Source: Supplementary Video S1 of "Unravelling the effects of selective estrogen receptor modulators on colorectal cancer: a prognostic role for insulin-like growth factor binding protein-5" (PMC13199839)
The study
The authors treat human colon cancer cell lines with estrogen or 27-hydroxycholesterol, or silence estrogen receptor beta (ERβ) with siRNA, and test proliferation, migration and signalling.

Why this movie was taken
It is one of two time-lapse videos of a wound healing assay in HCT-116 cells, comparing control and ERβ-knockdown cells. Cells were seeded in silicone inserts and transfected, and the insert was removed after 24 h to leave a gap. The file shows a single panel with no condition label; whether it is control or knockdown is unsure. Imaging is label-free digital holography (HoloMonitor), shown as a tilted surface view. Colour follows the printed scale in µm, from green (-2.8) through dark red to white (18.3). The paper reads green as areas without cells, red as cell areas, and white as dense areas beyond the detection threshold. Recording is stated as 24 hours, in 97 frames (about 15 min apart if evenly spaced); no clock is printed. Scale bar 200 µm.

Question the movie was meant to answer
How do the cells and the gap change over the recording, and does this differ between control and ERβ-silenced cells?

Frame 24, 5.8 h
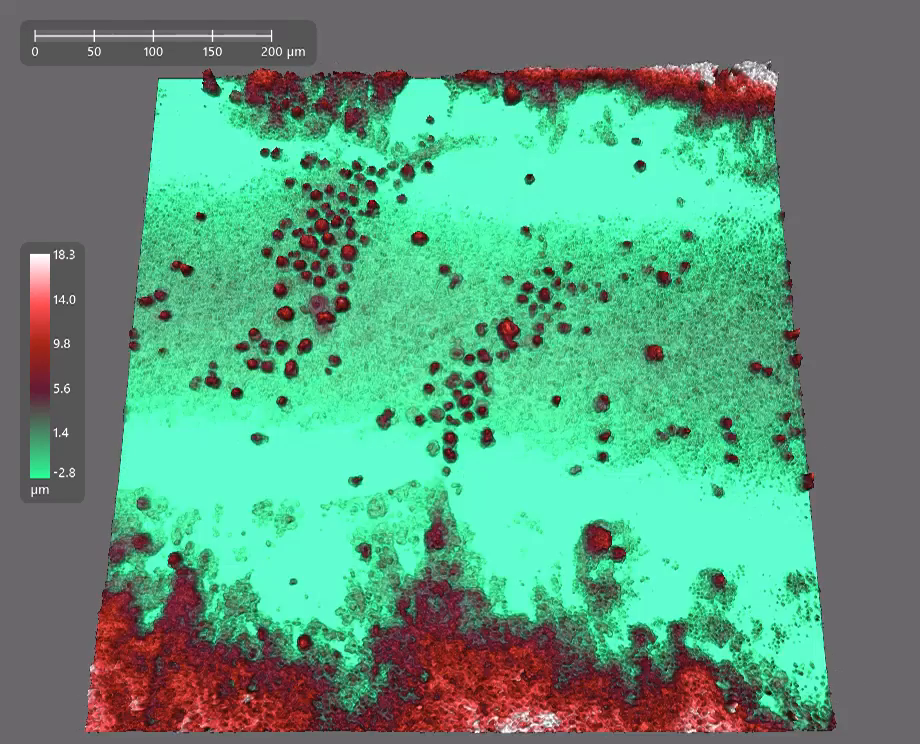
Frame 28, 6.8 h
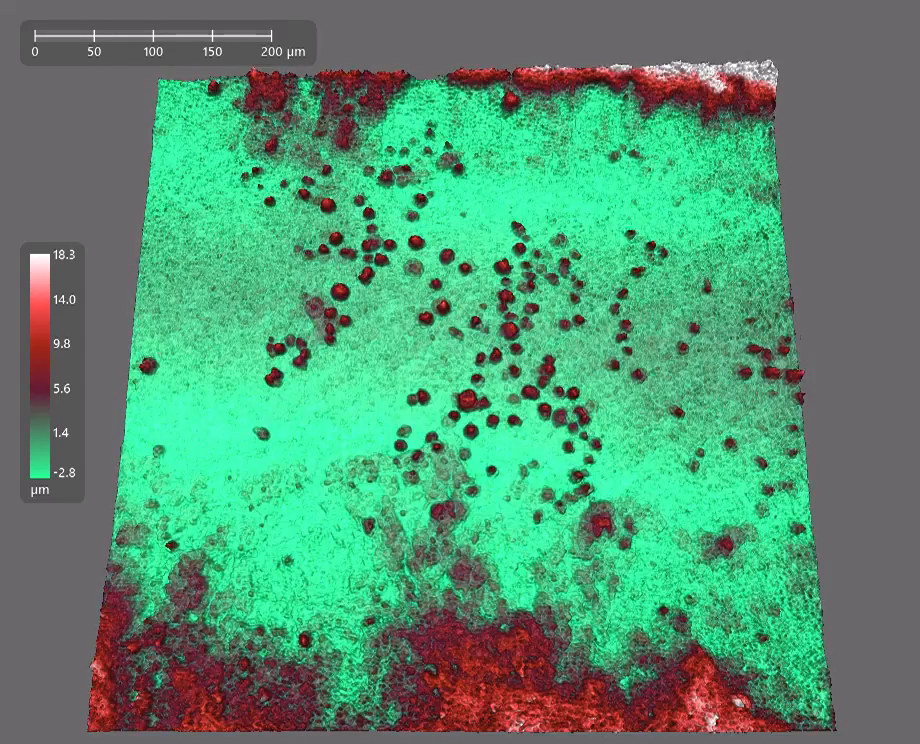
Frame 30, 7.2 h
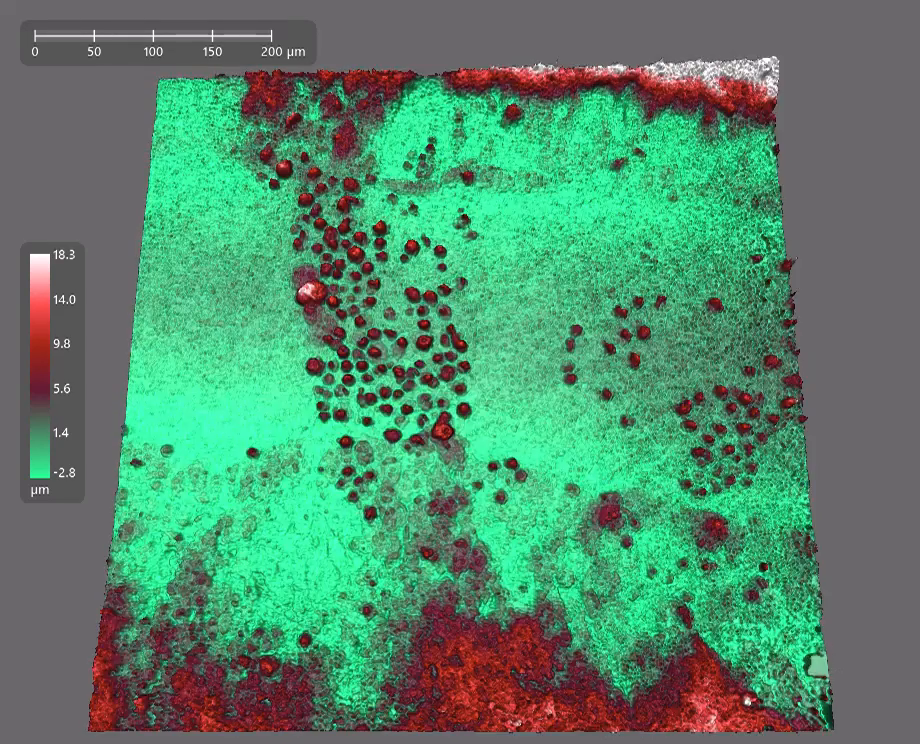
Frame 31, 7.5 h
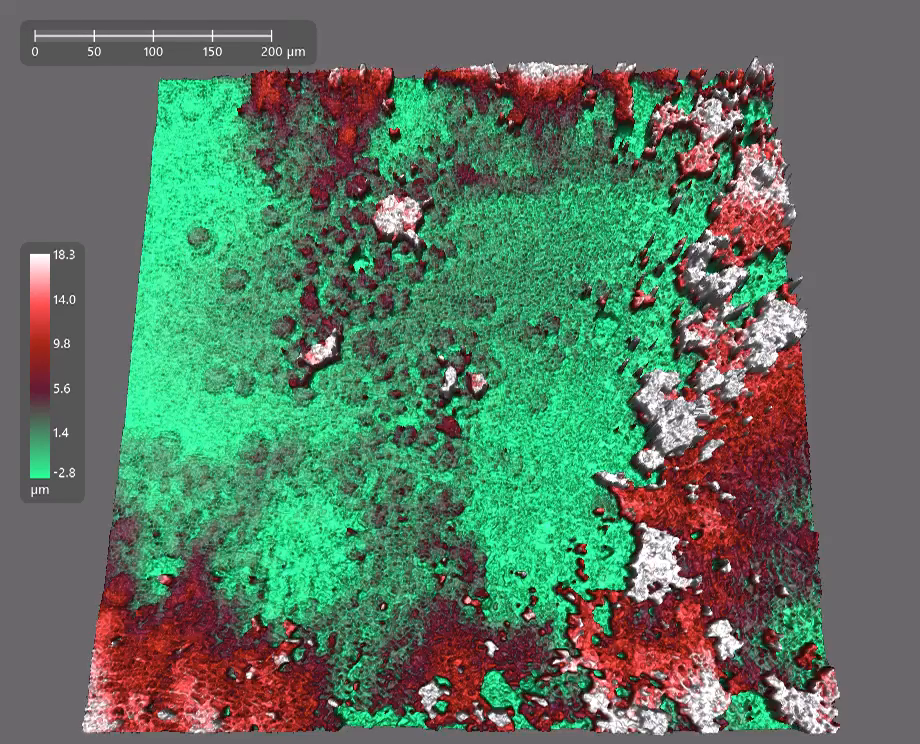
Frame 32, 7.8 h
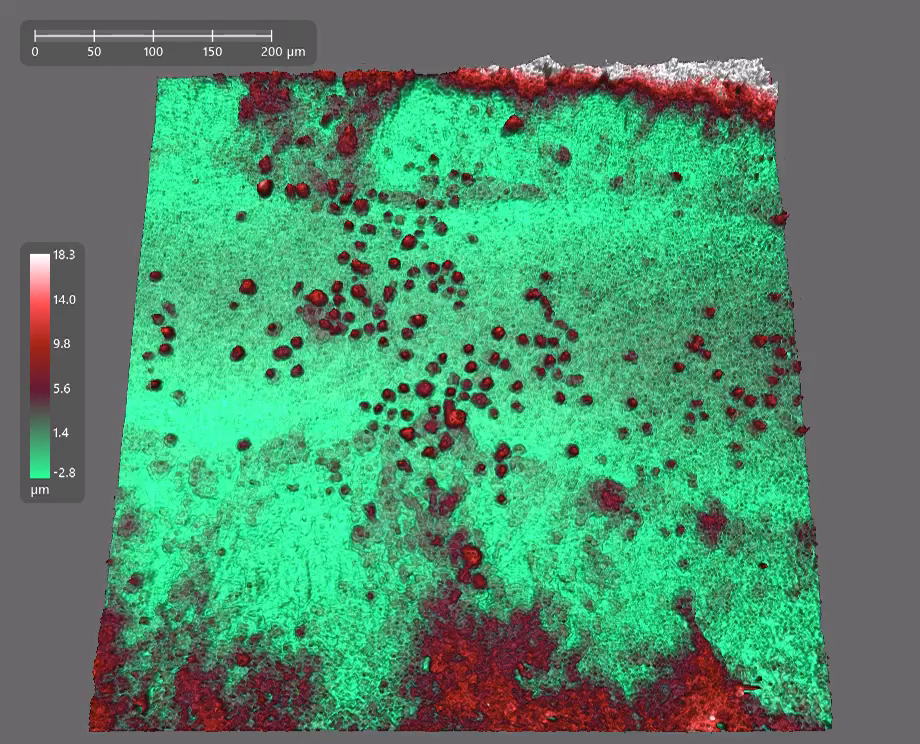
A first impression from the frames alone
Covered ground reads lower than bare substrate, inverting the assay's readout. Frames: from about 9.5 to 14 h the bare strip reads higher than much of the sheet behind both advancing margins, although that sheet contains cell-like outlines. After contact, wide zones on both sides of the seam still read near the floor to 24 h. Knowledge: cells normally delay phase relative to medium, so cell-covered ground should not read below adjacent bare substrate. Inference: a fitted background or unwrapping offset, probably pulled by the off-scale dense masses, pushes thin cells below zero. A fixed height threshold would then miss true coverage and could bias a control-knockdown comparison if the masses differ. Part of the contrast may still be real, if these follower cells are unusually flat.

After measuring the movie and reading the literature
Cell-covered ground looks empty from shifting background
In this label-free wound movie, and clearly in one of the three other movies, wide areas that cells appear to have covered are drawn lower than bare ground, most likely because the instrument's zero level varies across the field and jumps in time, so the printed colour alone cannot say where cells are.

What cannot be tested comes first: there is no stain and there are no holograms, so coverage is judged from outlines and texture, and the source of the offset is inferred.

Two dense masses of colon cancer cells border a gap and send thin sheets into it. Height is printed as colour, and the paper reads green as ground without cells. The first reader saw that ground behind the margins is lower than the bare strip. That holds: from frame 36 to 57 the zone above the lower mass reads 1.62 µm below the strip (median), in 22 of 22 frames, and behind the upper margin in 20 of 22. It does not hold for the whole sheet: ground just behind the lower front reads above bare in 13 of 13 frames. Outlines show cells in the low zone, and texture rises clearly in two of four boxes; the other two are unclear, and upper-zone coverage to 24 h is not shown.

Cells delay light relative to medium (established knowledge), so a sheet should not read below adjacent bare ground. The zero level moves instead. Ground in the lower zone sinks while still bare, from -0.22 to -1.46 µm and then below the colour floor (frames 8-16), with mid-field steady. A hole in the sheet reads 1.7-2.2 µm below the open strip in three of five frames; at frame 38 the same box reads above it. Between frames 57 and 58 all rows drop, median 1.74 µm, with the same cells in place.

Across movies, inversion is strong in other4 (21 of 21 frames), weak in other3 (27 of 28) and absent sheet-wide in other2 (15 of 32, median zero). One-step drops over at least 93% of rows occur in four of four movies.

The cause is not settled. Dense masses pulling the fit or the unwrapping is plausible, but early main frames have a mass and only a mild depression, and other4 is low at an edge with no mass in view. A reset when bare ground runs out fits part of the record, but other2 still has a gap, other4 drops repeatedly, and main drops again at frames 81-82.

For the paper the consequence is modest. It plots no closure area and says quantification was not feasible; its lines in Figure 9A follow the textured edges. The legend's rule that green means no cells fails where outlines are seen. Offset, slow background variation and fitting only verified background are known. This is an artefact worth a warning, not new biology.

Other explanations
(a) Flat follower cells: cannot put covered ground below adjacent bare ground, nor sink ground that is still bare. As the main cause of the inversion 3%; as a real part of the leader-follower difference possible and untested, about 12%.
(b) Low zones cell-free: against it, outlines and a clear texture rise in 2 of 4 boxes and margins that pass over the zone. For it, 2 of 4 boxes were not clear, and two fell to or below bare texture late. About 6% for the lower zone at frames 36-57; undecided for the upper zone after 14.2 h.
(c) Display only (colour clipping, tilt): inversion holds in unclipped frames and a view cannot produce a one-step field drop; about 2%.
(d) Bare strip raised by medium, focus or debris: mid-field stays near 0.45-0.9 while the lower zone falls; about 1%.

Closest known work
Nearest, PMC7904828 (opened, passages): interferometric phase has an unknown offset and slow variation across the field; background pixels are found by low variance, fitted with a polynomial, and the residual is checked. Same problem and same remedy. Differs in instrument (shearing interferometry); no wound, no covered-below-bare inversion in the passages read. What is left as new is only this instance: its size and its conflict with the legend's colour rule.
PMC7268593 (opened): offset, tilt and polynomial correction of skewed background in holography; sparse objects.
PMC8870653 (opened): rolling-ball background correction, subconfluent cells.
PMC4174518 (opened): holographic wound healing of Caco-2 in ibidi inserts; passages read report no inversion.
PMC7477226 (opened): commercial holographic system; automatic thresholds adjusted by hand.
PMC12074500 (opened): holography of confluent layers; no inversion in passages read.
PMC5364506, PMC13340711 (abstracts only): halo artefacts in other phase methods.

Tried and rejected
Fine-scale luminance texture as a coverage test: rejected, floating cells and speckle make bare ground score as high as sheet. Cell-scale texture: clear in 2 of 4 boxes only. Bare-area fraction from height texture: failed, it rises after contact in main because floor compression hides texture (0.06 to 0.21 at frames 57-58). Sheet-wide inversion in other2: looked for and not found. In other2 and other3 the zone nearer the front (rows 480-540 and 450-520) reads above bare in 22 of 32 and 23 of 28 frames. Tying drops to gap closure: only partly holds. Matching Figure 9A to frames: by eye only.

